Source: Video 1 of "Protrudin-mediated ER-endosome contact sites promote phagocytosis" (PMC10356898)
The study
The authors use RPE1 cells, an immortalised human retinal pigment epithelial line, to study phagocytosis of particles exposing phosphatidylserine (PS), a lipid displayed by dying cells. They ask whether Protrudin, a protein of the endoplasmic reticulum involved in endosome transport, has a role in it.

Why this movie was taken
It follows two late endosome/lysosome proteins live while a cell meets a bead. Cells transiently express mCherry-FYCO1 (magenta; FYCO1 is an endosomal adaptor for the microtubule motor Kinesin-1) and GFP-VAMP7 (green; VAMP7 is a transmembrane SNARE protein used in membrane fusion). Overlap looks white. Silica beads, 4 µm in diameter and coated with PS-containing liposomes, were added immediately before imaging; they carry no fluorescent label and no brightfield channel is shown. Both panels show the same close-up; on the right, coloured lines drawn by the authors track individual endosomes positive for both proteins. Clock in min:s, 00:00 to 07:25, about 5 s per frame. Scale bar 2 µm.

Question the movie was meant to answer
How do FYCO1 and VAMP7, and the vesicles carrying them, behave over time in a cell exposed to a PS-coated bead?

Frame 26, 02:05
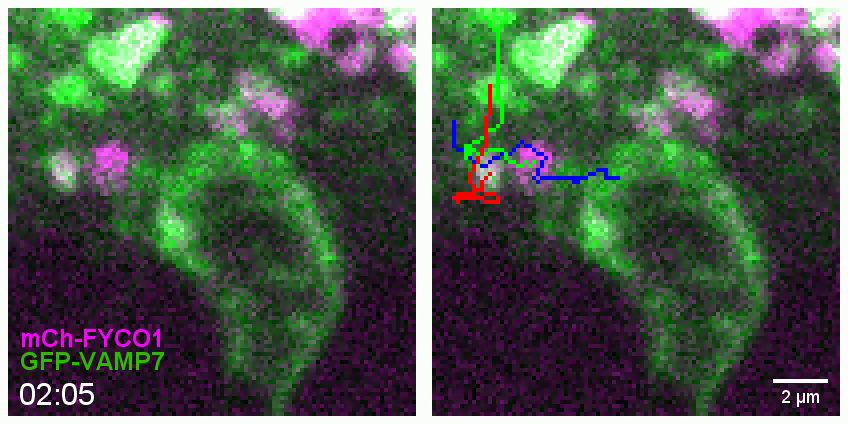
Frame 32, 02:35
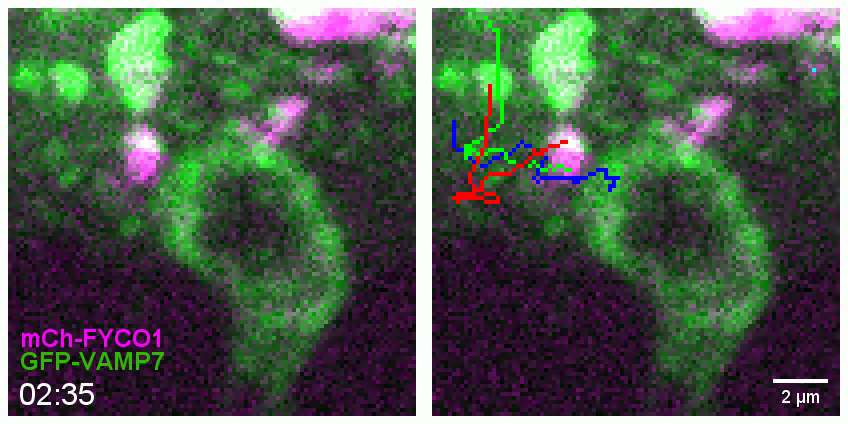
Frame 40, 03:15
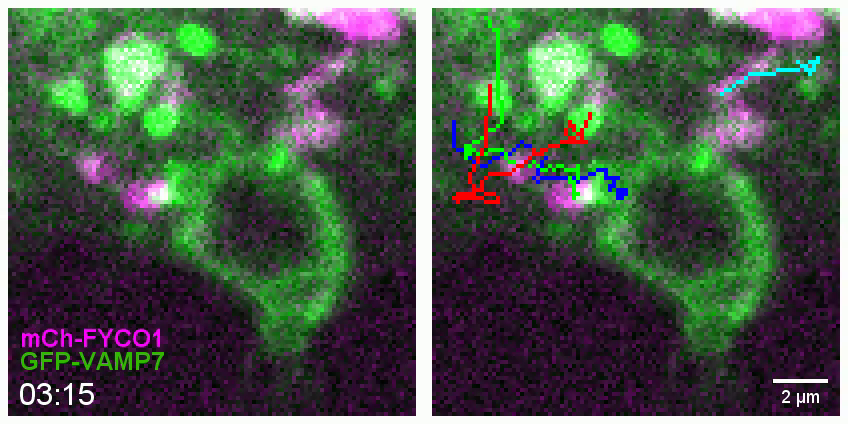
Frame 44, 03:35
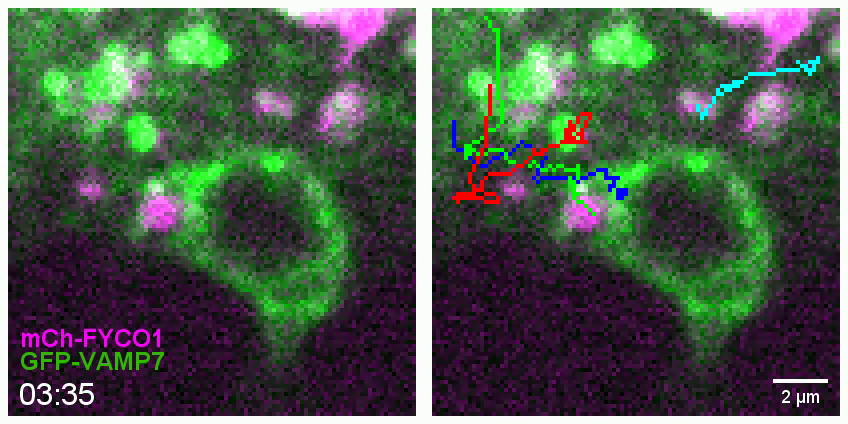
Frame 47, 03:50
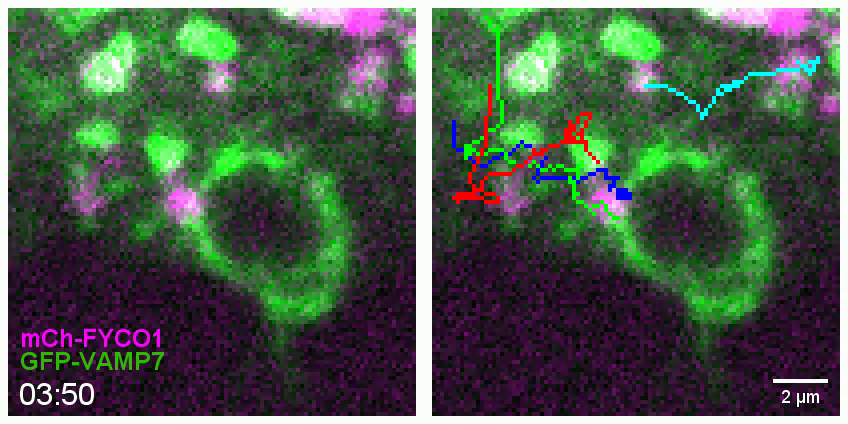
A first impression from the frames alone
Late endosomes repeatedly use one shoulder and bypass the nearer base. Seen: a double-positive spot sits on this side wall at about 01:50-02:25. Later endosomes touch the same side at about 03:10, 04:10 and 05:50, and all author tracks end there. Two of these endosomes start near the FYCO1 cluster, on the other side, and pass around the base without stopping on it. An elongated FYCO1 carrier lies close to the base at 02:15-03:20, then retreats. The same side put out the first cup arm at about 00:40. Inference: the phagosome may have a preset docking pole, set by a microtubule track, an ER contact, local PI3P or Rab7, or a gap in cup actin, while the base resists docking. Delivery is usually pictured as arriving anywhere on the cup.

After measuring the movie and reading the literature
Endosomes pass the cup's base, gather at side
In one filmed cell swallowing one bead, FYCO1-carrying endosomes collected in a single patch on one side of the forming phagosome, and two of the four arrivals that could be measured travelled around its inward-facing base to reach it; the cause was not tested and cannot be told from one optical plane.

What could not be tested comes first: there is one live cell, one bead and one optical plane, with no label for microtubules, ER, PI3P or actin. The cause is therefore open.

What is seen: as the cell wraps its bead, FYCO1-carrying late endosomes do not settle evenly on the new membrane. I fitted the phagosome outline in frames 18-90 and read both colours around it. A double-positive spot sits on the left wall, near 162-183 degrees, in frames 23-31, then fades. From about frame 45 a strong FYCO1 patch forms at the same side and remains, while base and right rim stay near background. This map does not depend on the authors' tracks.

Two of four measurable tracks detour. Both begin near 50 degrees, on the far side. Cyan comes within 1.6 µm of the rim over the base, moves out to 2.8 µm, rounds the shoulder and touches at 162-178 degrees. Magenta stays about 2 µm out and arrives at 173 degrees some 100 s later. One FYCO1 carrier lies about 0.5 µm from the base in frames 31-41 and leaves without measurable transfer, although brief contact cannot be excluded at this resolution.

Several measurements weaken the reading. Red and green come from the left, where the left shoulder is nearest. The blue object has almost no FYCO1. The early spot is not continuous with the patch. VAMP7-only vesicles touch the base around frames 50-59, and weak FYCO1 returns there at frames 80-81. So the base is not closed to late endosomes.

Why this side? Cyan, magenta and late red share a passage, on average within 0.5 µm, but only magenta is well separated in time, and paths to one patch must overlap near it. A shared corridor feeding an existing cluster is my best guess, at 45%. Chance and geometry, out-of-plane docking and a preset pole remain.

The paper says endosomes reach the 'base'. Its Fig. 6B plots the tracks ending on one side without remark. Fig. 6A, another bead, shows FYCO1 on two side walls; other fixed cups show rings or partial rings. That supports sides over base a little, and argues against a single pole. Video 2 is too slow to help.

Focal delivery through an actin-cleared base is established. What is left as new is a detour past the base in one phagosome. A decisive test is volumetric imaging of many beads with a microtubule label, scoring FYCO1-positive and FYCO1-negative arrivals separately.

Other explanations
A. Geometry, chance and selection: about 30%. For: only 2 bypasses; for left-starting vesicles the left shoulder is nearest; authors drew only endosomes reaching the cup; VAMP7 in the 6-16 px shell, frames 30-90, is higher at 90-180 deg (92-170, partly vesicles and the patch itself) than at 0-60 deg (43-79), so there may be more cytoplasm there. Against: the rim FYCO1 map, independent of tracks, is equally one-sided.
B. Preset docking pole (Rab7/PI3P, ER contact or actin gap) with a resisting base: about 12%. For: early spot at the later patch's angle; one FYCO1 carrier near the base for about 50 s without measurable transfer; left arm first. Against: early spot fades before the patch; VAMP7-only vesicles touch the base; no cue labelled; n=1 phagosome.
C. Out-of-plane docking: about 13%. For: fixed cups in Fig. 2E and Supplementary Fig. 3B carry FYCO1 around much of the circumference. Against: in this plane base and right rim stay nearly empty of FYCO1 for over 3 min.
Artefact (drift, bleaching, repeated frames) does not explain it: patch is phagosome-fixed, field stable.

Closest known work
Nearest opened: PMC10356898 (source), same data; reports delivery to the 'base' and plots one-sided tracks. Left as new: the measured one-sided FYCO1 map and two detours past the base. PMC4729869 (review, opened): focal delivery of VAMP3/VAMP7 compartments, and actin clearance at the base letting vesicles reach the membrane; same restricted entry, but there the entry is the base, here FYCO1 carriers pass it. PMC4752818 (opened by passages): dynein clusters in lipid microdomains on maturing phagosomes and engages a single microtubule; one-sided machinery, but for phagosome motion, not vesicle arrival. PMC7946854 (review, opened by passages): microtubule transport and actin as barrier; passages retrieved describe no preferred pole. PMC5379943 (abstract only): PLEKHM1 clusters late endosomes. Harrison et al. 2003 (PMC193691, could not be opened; title seen): phagosome protrusions along microtubules. Six searches found no report of late endosomes detouring around a cup base; that is a limited search.

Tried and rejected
First ring fit drifted to a wrong radius; redone with bounds. Colour extraction of green, and of magenta before frame 50, picks up real signal; a persistence filter fixed magenta from frame 50 (stray jumps at frames 77, 81, 84, 85) but lost green. Base resistance to all late endosomes rejected: VAMP7-only contacts. Track selection alone rejected: the rim FYCO1 map is equally one-sided. Positive control: the same polar measure detects the base carrier in the outer shell, so a base patch would have been seen. No permutation test: two bypasses in one cell cannot carry a p value. An earlier draft called the red and cyan runs minutes apart; they are about 15 s apart at the shared spot, so the corridor was lowered to 45%.

